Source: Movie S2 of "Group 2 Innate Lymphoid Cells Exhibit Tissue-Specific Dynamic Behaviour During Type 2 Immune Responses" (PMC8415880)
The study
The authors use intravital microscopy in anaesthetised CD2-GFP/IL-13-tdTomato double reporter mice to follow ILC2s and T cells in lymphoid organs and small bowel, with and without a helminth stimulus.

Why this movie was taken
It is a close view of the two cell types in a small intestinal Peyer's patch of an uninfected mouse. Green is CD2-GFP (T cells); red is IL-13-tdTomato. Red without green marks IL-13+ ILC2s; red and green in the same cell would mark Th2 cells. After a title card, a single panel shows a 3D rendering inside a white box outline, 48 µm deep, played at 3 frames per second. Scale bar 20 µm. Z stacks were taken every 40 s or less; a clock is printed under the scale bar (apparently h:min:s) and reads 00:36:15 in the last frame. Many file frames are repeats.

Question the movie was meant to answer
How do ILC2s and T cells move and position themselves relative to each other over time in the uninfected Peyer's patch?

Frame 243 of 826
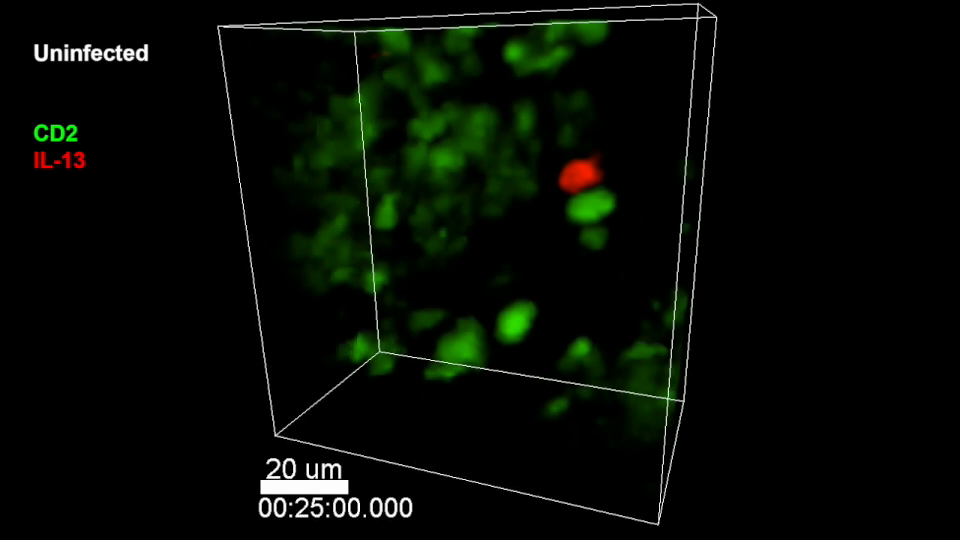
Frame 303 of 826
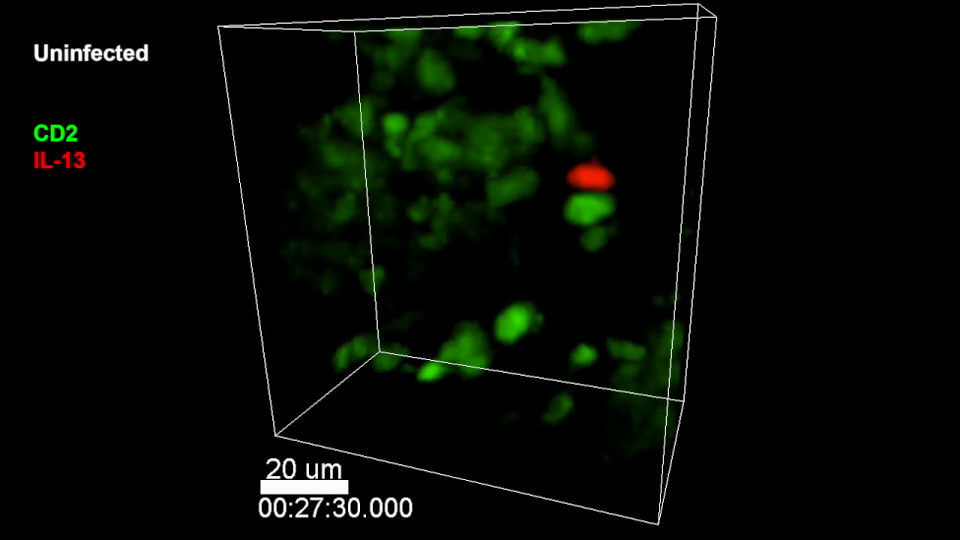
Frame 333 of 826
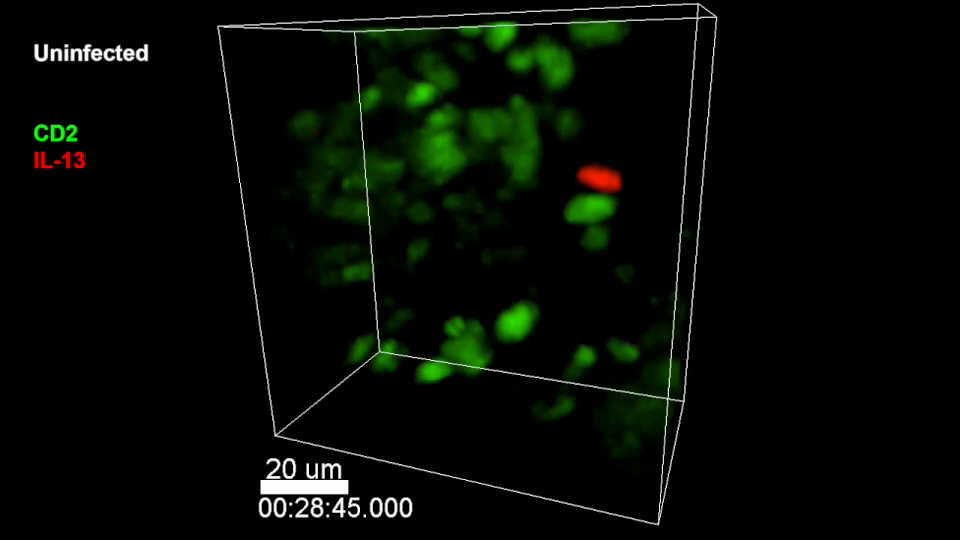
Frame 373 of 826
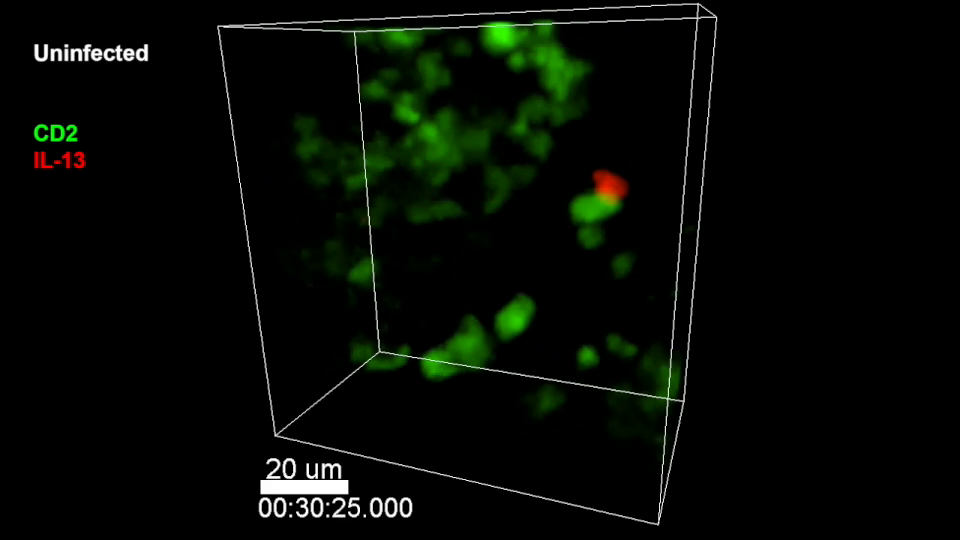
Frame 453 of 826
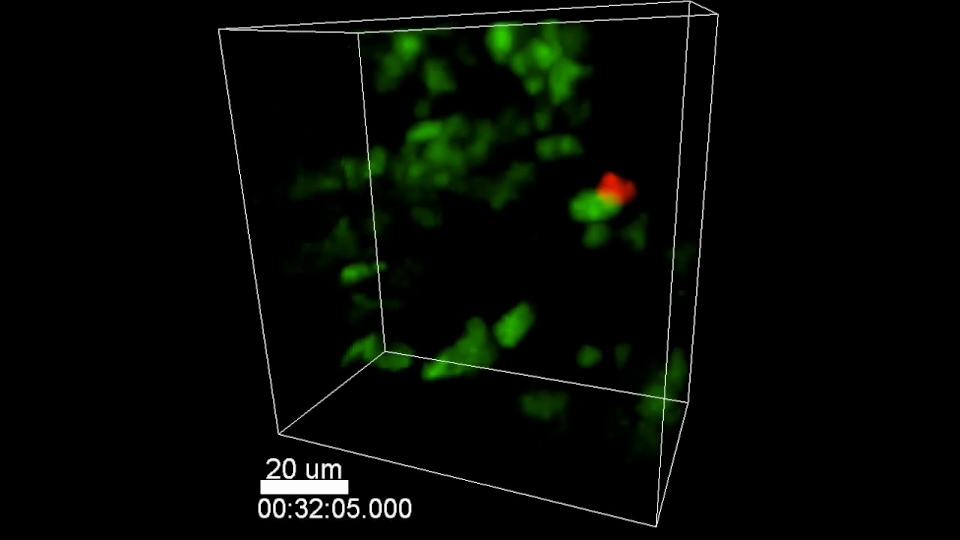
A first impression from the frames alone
One ILC2 swings about a quarter turn around a nearly fixed T cell and never clearly leaves it. Frames: at 25:00 the ILC2 lies above the T cell in the view. By 33:20 it lies at the T cell's side, and it is still there at 36:15. The T cell barely shifts. The dark seam closes at about 29:10, and the pair stays adjoined to the end: at least 11 minutes as neighbours and nearly 7 of likely contact, with both ends unseen. This does not illustrate the title card's 'briefly'. Inference: the ILC2 may be tethered to the T cell, or to something both cells sit on, and crawl around it, rather than patrol and hit it by chance. Confinement by unlabelled tissue, or slow local crawling past a stationary cell, could give the same path.

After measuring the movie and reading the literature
An innate immune cell slides past a T cell
In one filmed pair from an uninfected gut lymphoid patch, an innate immune cell creeps past a parked T cell, touching or nearly touching it for some minutes; a nearly straight path gives the same apparent swing, and the end of the contact is probably hidden because the cell slips out of the imaged slab.

The question is whether a resting IL-13+ ILC2 in a Peyer's patch circles a T cell and clings to it, or passes by. The evidence is one pair in one movie, and the decisive tests (3D tracks in every scan, footage outside the clip, a stromal label, blockade) cannot be run on it.

The swing is real in projection. Over 28 scans the ILC2's bearing from the T cell falls from about 111° to about 20°, while a landmark cell keeps its bearing within 5°, so the tissue is not turning. The T cell ends 1.3 µm from its start and the ILC2 9.5 µm. A gap is seen in the first ten scans, closes at 29:10-30:00, and gives way to overlap. The bearing had already reached about 71° before the gap closed, so much of the swing came before any contact.

Two readings fail. First, 'never clearly leaves'. The authors' camera turn at 32:05 let me place both cells in depth: ILC2 at 46 µm of 48, T cell at 40. Most of their 7 µm separation is along depth, and the ILC2 lies at the cut face. Its red then drops about 70% in under four minutes, against 15% for the T cell. I infer that it slides out of the slab. Against this, other green regions dim by 22-58% over the same time, so bleaching or drift contributes. After 32:05, overlap in one view cannot prove contact.

Second, the tether. A straight line through the ILC2's positions gives a swing of 108° to 30°, against 108° to 28° observed, and fits better than a circle centred on the T cell. Against my reading, a free arc fits better still before 32:05, with its centre 1.6 µm from the T cell. Crawling round the T cell is thus possible but not required. The one other pair I measured, in infected gut wall, holds its bearing for about 49 minutes.

The paper already shows this event: Figure 3D is the same pair over 4'35", and Figure 3E plots uninfected contacts up to about 8 minutes, mean 4.1. 'Briefly' means minutes, against hour-long dendritic cell contacts. Sliding contacts are known for T cells as kinapses. What remains is a caution for this one example: its contact ends near the edge of the imaged depth. Whether other plotted contacts were cut off likewise is untested.

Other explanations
1) ILC2 tethered to the T cell, or both to a shared support, and crawling round it (about 15%). For: the arc before 32:05, and the pair stays within 21-37 px throughout. Against: distance is not constant, a T-centred circle fits worse than a line, a line gives the same swing. The flat S6 pair is another tissue and infected, so weak evidence.
2) Confinement or guidance by unlabelled stroma: compatible with a pass or a tether; untested, so no separate figure can be defended.
3) In-plane tissue rotation: excluded by the bottom landmark. z drift may help carry the ILC2 out, since many green regions dim.
4) Bleaching or reporter loss instead of exit (about 20%): for, green regions fall 22-58%; against, the ILC2 falls 70%, faster late than early, and sits at the cut face.
5) No membrane contact, only close approach (about 20%): centres are 7.0 µm apart at 32:05; submicron gaps are not resolvable.

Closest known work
PMC8415880 (opened; nearest): the same pair and contact, with durations plotted. Left as new: only that the path is a near-straight swing and that the ILC2 is at the edge of the volume, so the contact end is cut off in this one movie.
PMC5775504 (opened): T cells crawl as kinapses for hours on confined stimulatory spots; durable contact need not be static, and 3D in situ imaging cannot resolve the mode. Human T cells in vitro, not ILC2s.
PMC11176369 (opened, passages): fixed confocal ILC2-T contacts in lymph node with SLAMF3/5 at the interface; no dynamics in the passages read.
PMC8222800 (opened; only its abstract matched): lung ILC2 migration review.
PMC6743022 (listing only): kinapse- and synapse-like T cell-DC contacts.

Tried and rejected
In-plane tissue rotation. Same pair in S1 outside the clip: not identified, different clock. A constant gap of several micrometres: the seam closes. Circle centred on the T cell: worse than a line. S6 as a second swinging pair: flat bearing. First view_frames crop missed the cells. Not run: 3D for other scans, a test of whether green cells at the deep face dim like the ILC2, tracking in S4.

